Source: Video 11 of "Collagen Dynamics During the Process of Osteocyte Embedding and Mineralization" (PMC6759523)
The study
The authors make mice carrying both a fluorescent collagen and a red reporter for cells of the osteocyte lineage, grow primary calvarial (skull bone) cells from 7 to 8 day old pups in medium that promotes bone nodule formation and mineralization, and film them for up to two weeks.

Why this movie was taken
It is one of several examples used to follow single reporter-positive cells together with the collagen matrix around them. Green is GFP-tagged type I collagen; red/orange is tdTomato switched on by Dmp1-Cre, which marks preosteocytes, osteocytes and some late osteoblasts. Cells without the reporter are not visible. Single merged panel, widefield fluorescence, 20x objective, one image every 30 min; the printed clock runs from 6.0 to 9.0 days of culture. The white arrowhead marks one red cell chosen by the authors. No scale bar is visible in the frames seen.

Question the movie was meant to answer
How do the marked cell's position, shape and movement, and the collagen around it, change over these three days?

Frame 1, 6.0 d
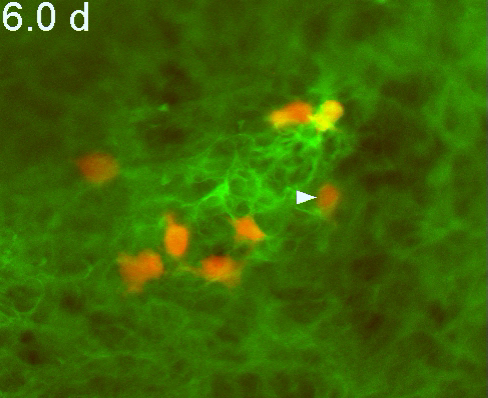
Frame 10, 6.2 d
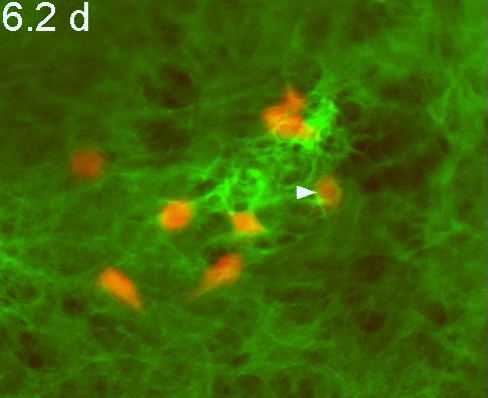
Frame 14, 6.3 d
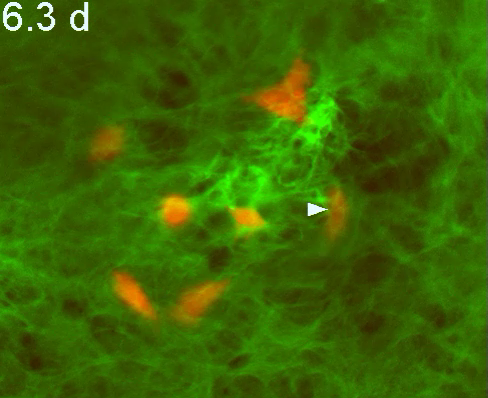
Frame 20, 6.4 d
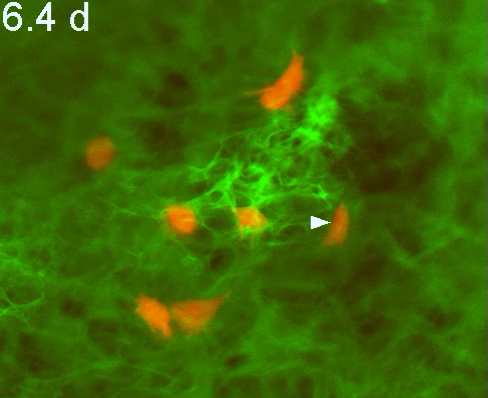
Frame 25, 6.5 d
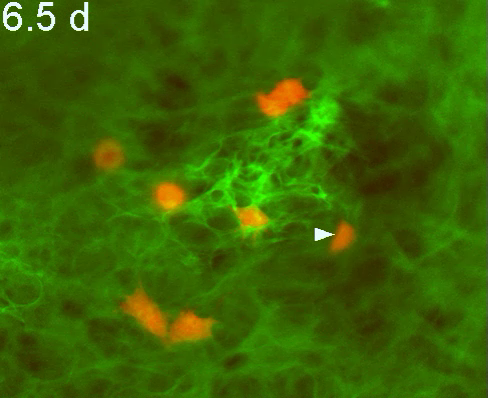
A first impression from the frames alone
A diffuse collagen-poor region becomes two large, rounded, rimmed spaces, with the marked cell between them. Frames: at 6.0 d this area is an irregular dim zone near the far end. It later extends beside the marked cell's path, and by 8.2 to 9.0 d it reads as an upper and a lower rounded space, each wider than a lineage cell. Fine fibres border them, and the marked cell's upper end lies near their junction. Much of the deepening precedes the contrast change at 7.7 d. Inference: unlabelled cells or an adipocyte-like cell could fill them, cells could degrade or push matrix aside, or mineral could exclude or mask GFP. The cell's late reversal may reflect steering along the rim.

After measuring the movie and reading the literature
Small collagen gaps merge into one large space
Beside one growing bone nodule in culture, a group of small collagen-poor gaps joined into a single fibre-edged space about 40 micrometres across, while a second space above it was dark from early on and mainly came into clearer view.

What is missing comes first: without a z-stack, transmitted light or dyes for this field, neither the cause nor the contents of these spaces can be tested, and no other movie I opened demonstrates the event (0 of 5).

The end state is real. By day 9 two dark, fibre-edged discs, about 41 and 36 um across, lie beside the nodule, with the marked cell on the edge of the lower one.

Their histories differ. The lower space (1 of 2) formed by joining. At about 6.4-6.8 d it is several small gaps separated by strands. Between frames 20 and 70 the main strand loses signal by 1.11 image-spread units; none of 193 equally dim places elsewhere lost as much. This precedes the contrast change at 7.7 d, so the first reader was right about that for this space. The clearing is partly reversed, or viewed at another depth, after about frame 104: by the end, 4 of 174 matched places had changed as much.

The upper space was as dark at frame 20 as at frame 82 and did not deepen overall (+0.02). Its apparent late rounding follows a linear contrast remap at frames 82-83 and a return to focus near 126. A dim labelled cell lay over it for about 17 h, at an unknown depth.

Why did the lower gaps join? Cells retracting or displacing thin collagen is my preferred account, at about 45%. The same culture shows cells pushing fibrils into rimmed holes, and the marked cell lay over the site during much of the change. But the rim did not move outward while the strand was lost; only 1 of 5 intervals, frames 84-98, exceeded random motion. The left part began to dim before the cell covered it. A local shift in depth is a serious rival, because one plane of five is shown; proteolysis or an unlabelled large cell also remain possible. Mineral is unlikely: it appears in collagen-rich foci, and movie 7's pocket is smooth in DIC while its surroundings are mineralised. Steering of the marked cell along the rim is untested.

Large collagen-poor pockets near nodules occur in 3 of 5 other movies, but movie 13's is stable and movie 7's is ambiguous. The paper reports hole formation at lacuna scale; Fig. 6A crops most of these spaces away, and S3 and Fig. 4 do not address them. I count this as one larger instance of a known behaviour.

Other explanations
1. Depth: best plane of five is shown, so fibres may continue at another level. For: fluctuating focus, partial reversal after 104, nested arcs at the end, strand's largest step in a sharpness dip. Against: 0 of 193 matched places change as much, so it is not a field-wide focus effect; a local tilt remains possible. About 25% for the lower space.
2. Contrast/focus display artefact. For: remap at 82->83 and refocus at about 126. Against: the deepening precedes the remap, which the standardised measure ignores. Main account of the upper space; about 5% for the lower.
3. Proteolysis. For: signal lost without outward motion. Against: no protease test; retraction or depth look the same. About 12%.
4. Adipocyte, giant or swollen unlabelled cell. For: round, 36-41 um. Against: no DIC or lipid data, starts as several gaps. About 12%.
5. Mineral masking GFP. Against: authors place mineral from about day 9 in collagen-rich foci, and movie 7's pocket is smooth in DIC while its surroundings are mineralised. About 1%.
6. Separate question: rim steers the marked cell. Not tested; the reversal (about frames 70-80) comes before crisp rims are visible. About 10%.

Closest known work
PMC6759523 (source; opened) is the nearest: same culture, cells push collagen outward into rimmed holes, with compaction around them. Left as new: one 41 um marginal space formed by joining of smaller gaps, larger than its lacunae. Lu et al. 2018: not opened, not found in PMC, known only through the source's summary, so overlap cannot be excluded. PMC10863643 (opened, selected passages): osteocyte-like cells in an alginate-collagen gel; no live merging of gaps in the passages read. PMC6080847 (abstract opening only): live collagen in zebrafish skin, different tissue.

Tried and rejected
Ratio to the median and thresholded dark area: rejected across frame 83 (area jumps from 10783 at frame 81 to 17060 at frame 89, mostly the remap). Linear harmonisation: goes against lasting deepening (ratios rise after 83), though its additive floor compresses ratios as the image dims. Claim that the left part cleared because the cell left: weakened, as dimming began before it came and partly reversed. Outward pushing: not shown during strand loss. Merging in other movies: stable pocket (13), ambiguous by eye (7), pocket without merging shown (5). Labelled cells inside at the end: none. Mineral masking: rejected. Cannot be run here: z-stack, DIC, lipid or nuclear dye, protease inhibition. Searches returned no matching paper, which is weak evidence.

